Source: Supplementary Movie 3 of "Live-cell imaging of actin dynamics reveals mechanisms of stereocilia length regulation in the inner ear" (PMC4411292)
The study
The authors film actin in sensory hair cells of cultured utricles (a balance organ) from C57Bl6/J mouse pups, postnatal day 2–5, to test how the actin cores of stereocilia are maintained. Stereocilia are the actin-filled projections on the hair cell's apical surface.

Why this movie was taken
Every transfected cell was filmed and sorted by behaviour; this montage groups cells of one class. Cells were transfected by gene gun with wild-type EGFP-β-actin (shown in grey), which reports expressed actin. There are 19 boxes in a four-column grid, each a maximum projection of one region from a spinning-disc z-stack. Stacks were taken hourly, starting about 24 h after transfection, for 62–92 h. No clock or scale bar is printed. Contrast was normalized frame by frame, so brightness and noise cannot be compared directly across time.

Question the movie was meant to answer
How do the shape of the cell's projections and the distribution of EGFP-β-actin along them change, if at all, over several days?

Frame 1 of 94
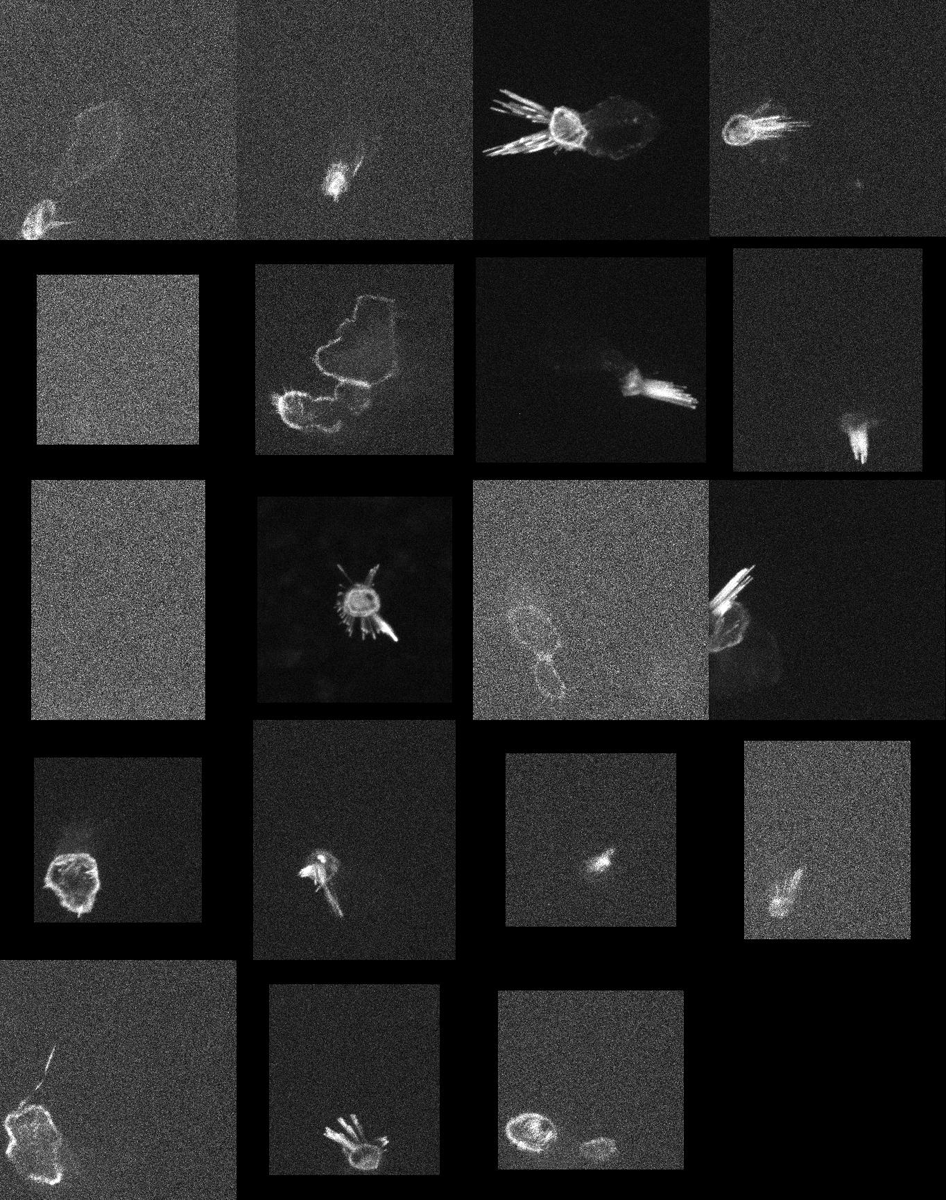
These are sensory hair cells of the neonatal mouse utricle, still building their bundles. Each stereocilium has a core of parallel, crosslinked actin filaments, with barbed ends at the tip and a rootlet anchored in the cuticular plate, the actin mesh beneath the apical surface. An actin belt at the cell junctions encircles that surface. Graded stereocilia lengths help the bundle turn deflection into channel opening, so length must be controlled. EGFP-β-actin can report where new subunits enter: a core that treadmills should carry label from tip to base, whereas a stable core should stay largely unlabelled except where filaments grow or exchange.

About a day after transfection, the cells are in very different states. Several have bundles labelled along much of their length, including one with long, splayed projections beside a bright apical ring and a faint cell body. Full-length label probably means these cores grew while the reporter was available, though turnover is possible. Another cell bears short projections around its apex and one thicker cluster, perhaps an immature bundle. Others show mainly cortical or junctional outlines, so their identity as hair cells is uncertain here. Two boxes hold only amplified noise, consistent with reporter actin not yet detectable. A single time point cannot separate growth from turnover.

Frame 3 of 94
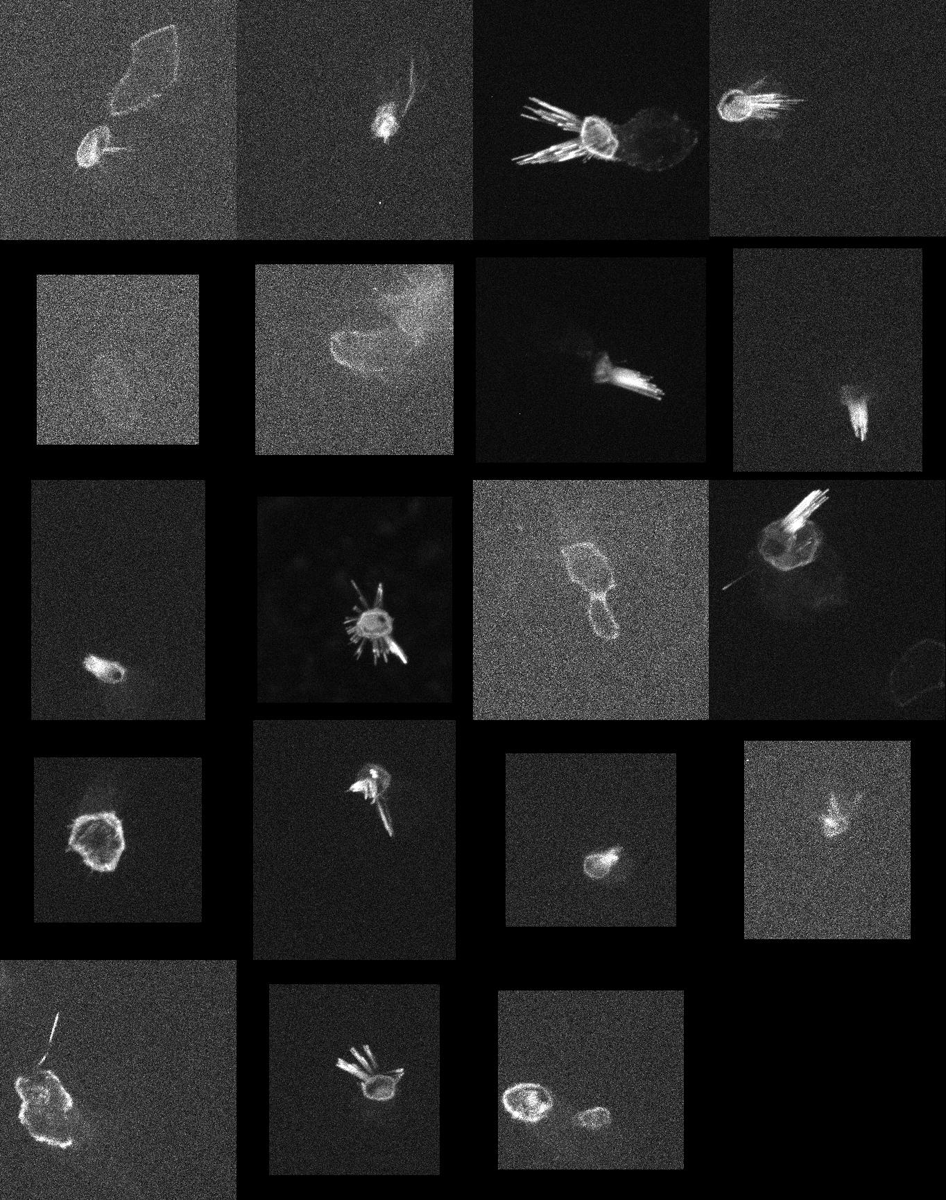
Over about two hours, the labelled bundles keep their arrangement, but the spiky immature-looking cell is already extending its projections. Its fringe of short projections reaches visibly farther beyond the apex while the apex stays round, so growth explains this better than tilt. In the splayed cell and the fan-shaped bundle, projections keep their relative lengths, and EGFP-β-actin still runs along them. Filament crosslinking probably maintains this form, but stable length does not exclude subunit exchange within already labelled cores.

One correction: a formerly blank region now contains a fully labelled bundle, which appeared within one hour at the crop edge while many other cells shifted the same way, so drift into view explains it better than new expression. The other blank region gains only a faint cell outline, from rising expression or refocusing. The dark, eccentric spot in the spiky cell's apex is probably the actin-poor fonticulus, where the kinocilium's basal body sits, which supports hair-cell identity.

One junctional outline develops a notch and an inner ring, suggesting more labile cortical actin. Another fragments into haze, probably through drift and defocus.

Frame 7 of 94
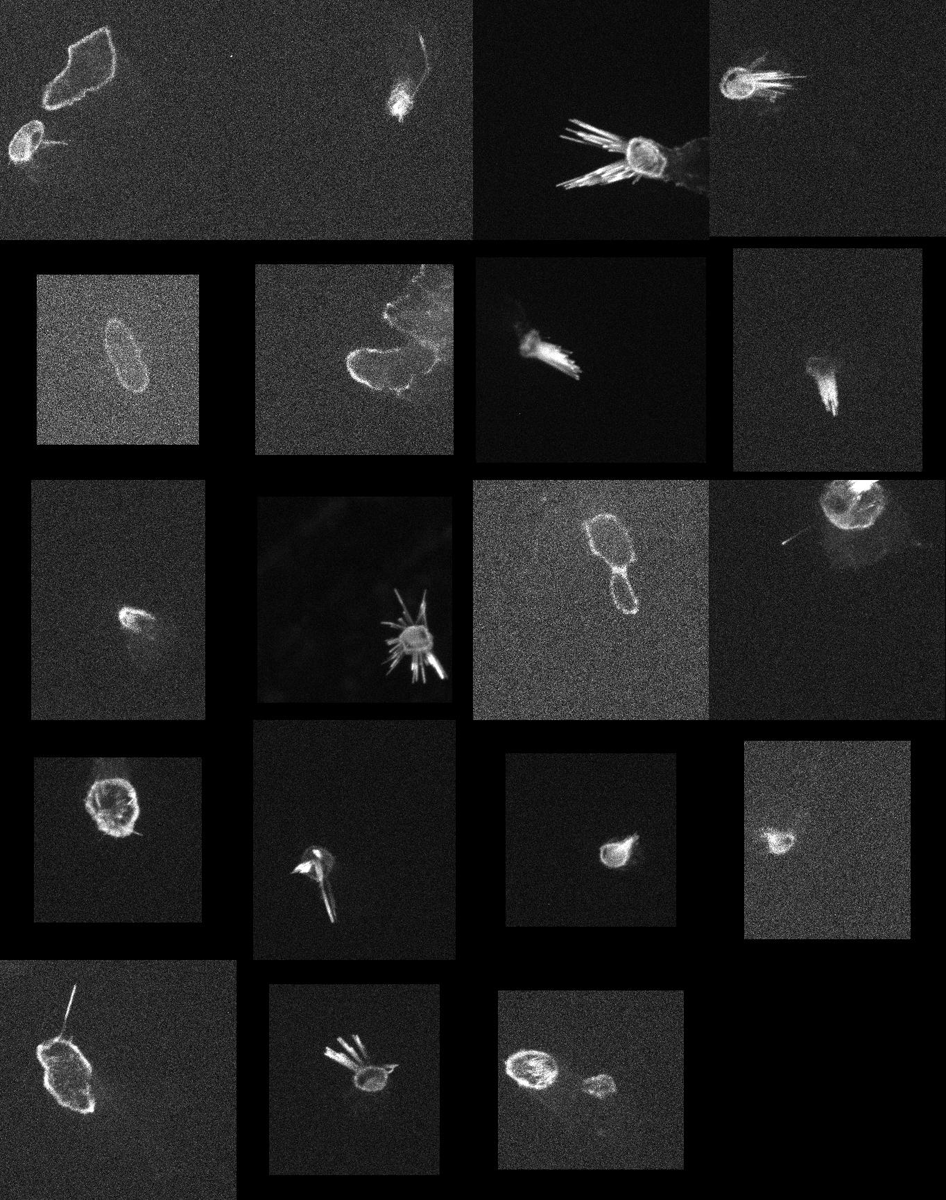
Over about four hours, the labelled bundles keep their architecture while some of them grow and actin in several apical surfaces reorganizes. In the spiky cell the longest projections, measured from the apex centre, reach about a tenth farther, and the compact downward-pointing bundle lengthens by a similar fraction. The splayed cell's shafts change little. The new length carries label, as expected if cores are still being assembled while the reporter is available.

Cortical actin looks more labile. The notched junctional outline smooths within about an hour and its inner ring fades, so that indentation was transient, perhaps from local actomyosin tension. A polygonal apex fringed with short protrusions becomes rounder, with coarse actin clumps inside, and the larger cell of a neighbouring pair replaces its central patch with streaks, though refocusing may contribute.

The faint oval cell emerges steadily frame by frame, which favours reporter accumulation, without excluding better focus. The outline that dissolved into haze has returned with a neighbour's edge, supporting defocus rather than disassembly.

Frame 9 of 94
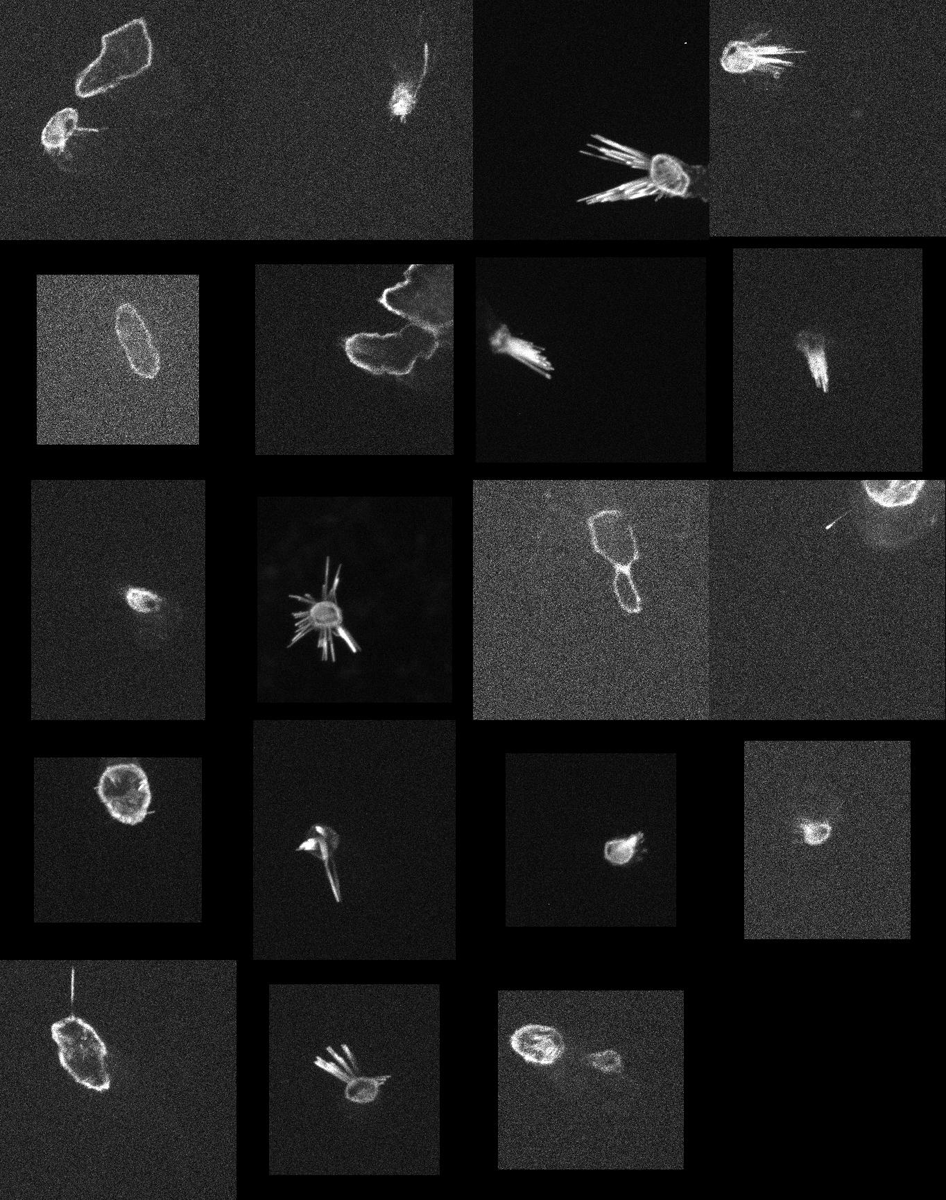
The hair cells keep their stereocilia cores intact for another two hours, while finer protrusions and cortical actin still rearrange. In the splayed, fan-shaped and spiky bundles, individual shafts hold their relative lengths and full-length EGFP-β-actin label, even when whole cells shift within an hour. The lone projection on the large elongated apex swings upright but stays straight and about as long. It probably pivots at its base like a stiff rod, as crosslinked cores do. By contrast, the thin process above the small compact cell changes its curve hourly, so it is more flexible and may be a filopodium-like extension.

One slender process beside a large rounded apex stays brightest at its distal end. That fits new subunits entering at barbed ends of a weakly labelled core, though a swollen tip could look the same.

The clumped, rounded apex loses much of its interior actin texture as its rim becomes smoother, through either cortical remodelling or refocusing. The two abutting lobed cells now show a sharper boundary, more likely from focus than junction assembly.

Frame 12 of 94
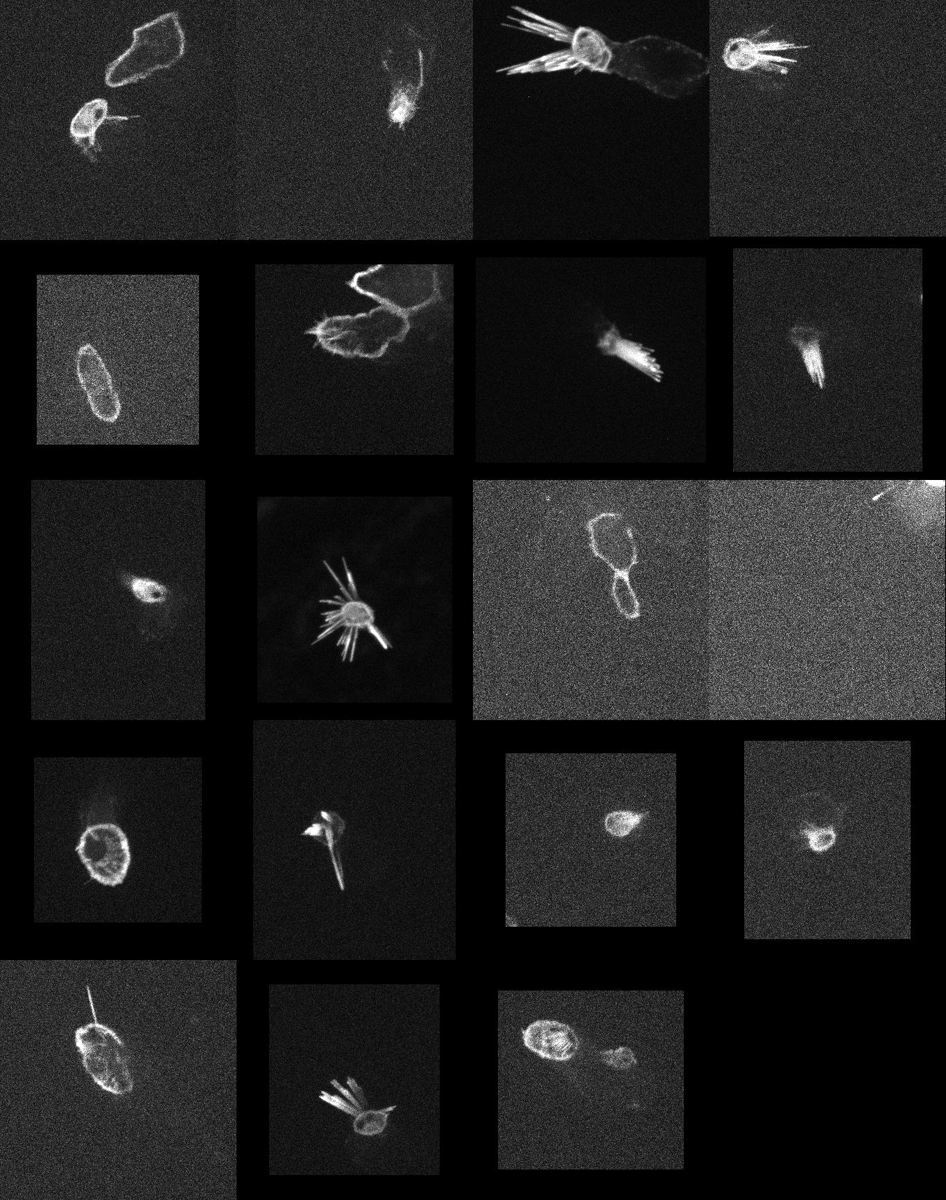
The stereocilia cores stay intact for another three hours. The splayed bundle keeps its two diverging groups of labelled shafts, the fan keeps its stepped tips and the spiky cell its array, even though some whole cells shift position within an hour. The splayed cell's faint body is now in view behind its apex, confirming that these projections rise from one elongated cell.

The clearest change is in one of the two abutting lobed cells, whose free end sharpens stepwise into a bright point with short spikes, while streaks converge on it inside. Such convergence suggests bundled cortical actin, perhaps pulled by myosin or feeding a protrusion, and is not typical of an ordered stereocilia bundle.

The distally bright process keeps that pattern at each time point, so the enrichment is not momentary, but no lengthening of the bright segment is clear, and its cell is leaving view. The lone projection tilts again and looks somewhat shorter, probably foreshortened by projection rather than disassembled.

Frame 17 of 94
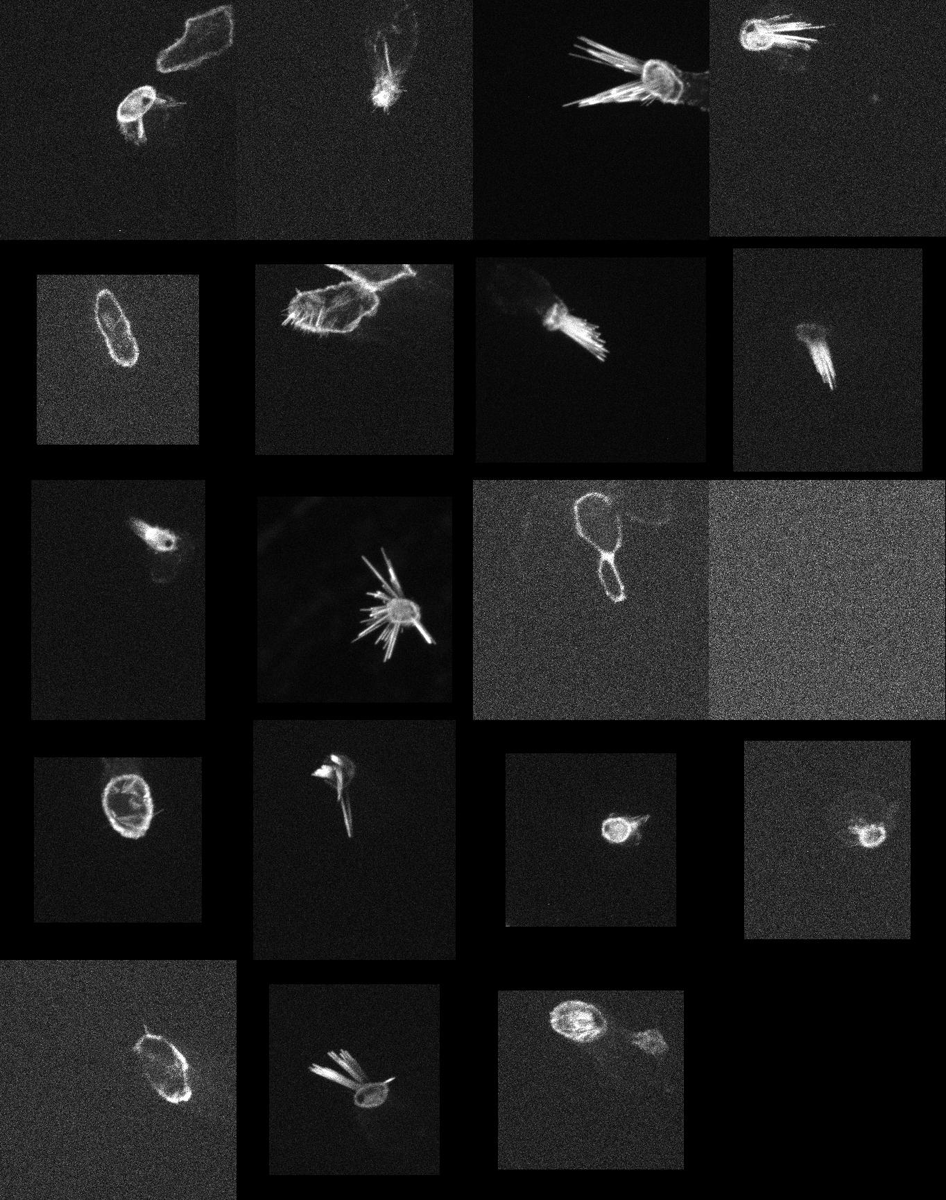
Over five hours several bundles lengthen slightly, while single protrusions and cortical actin change shape. The spiky cell's longest shafts, the compact downward-pointing bundle and the splayed cell each gain roughly 5 to 8% in projected length, with label along the shafts. Changes this small are easy to miss from hour to hour, but they continue the earlier extension of the first two. They fit slow net assembly at barbed ends, although tilt can add to any one bundle.

The lone projection behaves differently: it shortens hour by hour to a faint stub while its apex stays in view. My earlier preference for foreshortening is therefore weaker. Net filament loss and retraction now seems at least as likely, and a filopodium- or microvillus-like process would be more labile than a crosslinked stereocilium, though tilting still contributes.

The lobed cell's pointed end widens into a comb of short spikes, with roughly parallel actin streaks running into it. This suggests that local bundling and barbed-end growth are building a protrusive edge. In the rounded apex, the clumps give way to a few strands spanning a darker interior, probably cortical actin gathered into cables, perhaps by myosin.

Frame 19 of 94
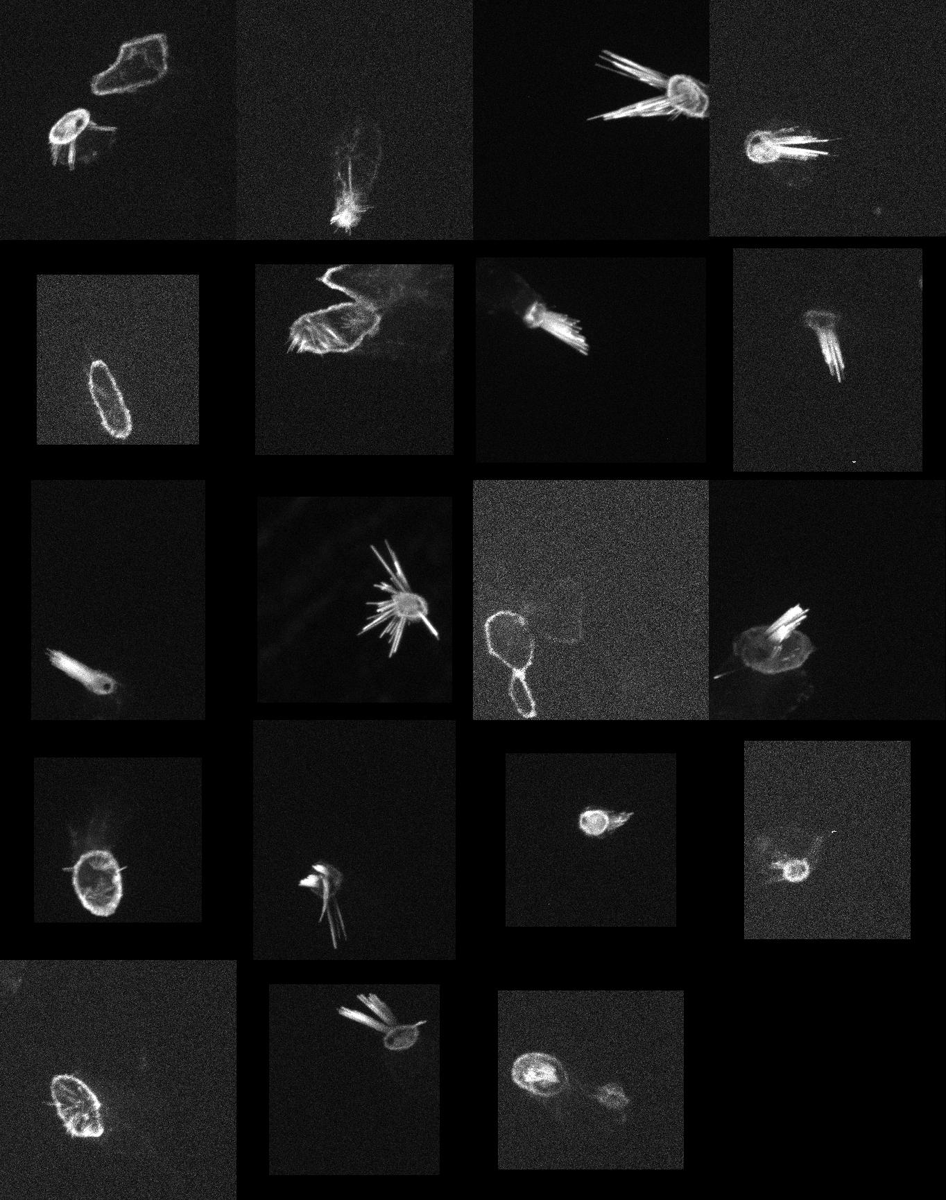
The stereocilia cores keep their form through a large displacement of the tissue. Many cells jump together in the second hour, and the region that had gone blank again shows a labelled bundle with its whole apical surface. That bundle cannot have been built in an hour. Its return supports drift rather than new expression, and its cores were probably standing out of view. The bundle beside the dark, probable fonticulus looks longer after the jump, most likely because it now lies flatter in projection. In another cell, the single tapering projection separates into several thin shafts, probably splaying or seen from a new angle.

Cortical actin does appear to change. The elongated apex that lost its lone projection fills with cross-running streaks, some already visible before the jump, suggesting cortical bundling. The lobed cell keeps its spiky edge and inner streaks, so that organization outlasts a transient ripple. The larger cell of the loose pair again shows a bright central patch as its streaks merge, through recoalescing actin or a different focus.

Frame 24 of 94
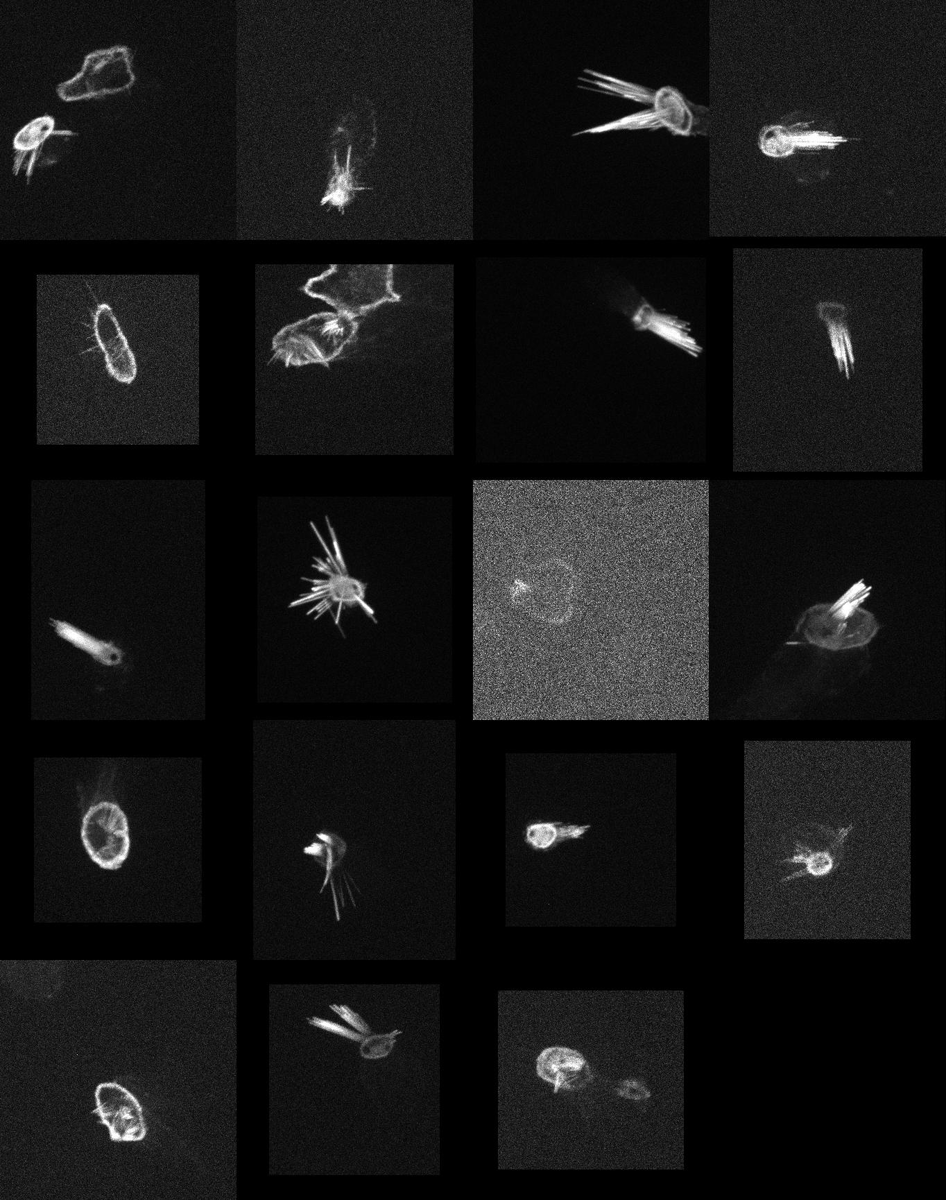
The lobed cell begins to build what looks like a new hair bundle. A fuzzy cluster appears in the clearer half of its apex, beside the neighbour, and within five hours becomes a bright tuft of short, nearly parallel actin bundles. Stereocilia arise this way, from microvillus-like protrusions filled with bundled filaments, so this cell is probably an immature hair cell. Its spiky edge at the other end rounds off, so that edge was a passing phase.

Older bundles keep growing. The spiky cell's longest shafts and the compact bundle each gain another 5 to 7% in projected length, and the small ringed cell extends thin shafts on both sides of its apex.

One pair of cells is probably lost from the epithelium. The larger of two joined junctional outlines shrinks and gains interior actin within an hour. An hour later both outlines are gone, while their faint neighbour stays in place, so lateral drift alone cannot explain it. Contraction of the junctional belt before extrusion or death would fit, though the cells could have left focus. The neighbour shows a compact label cluster at its edge that grows clearer, perhaps short protrusions. The narrow elongated apex extends several hair-thin, probably filopodium-like processes.

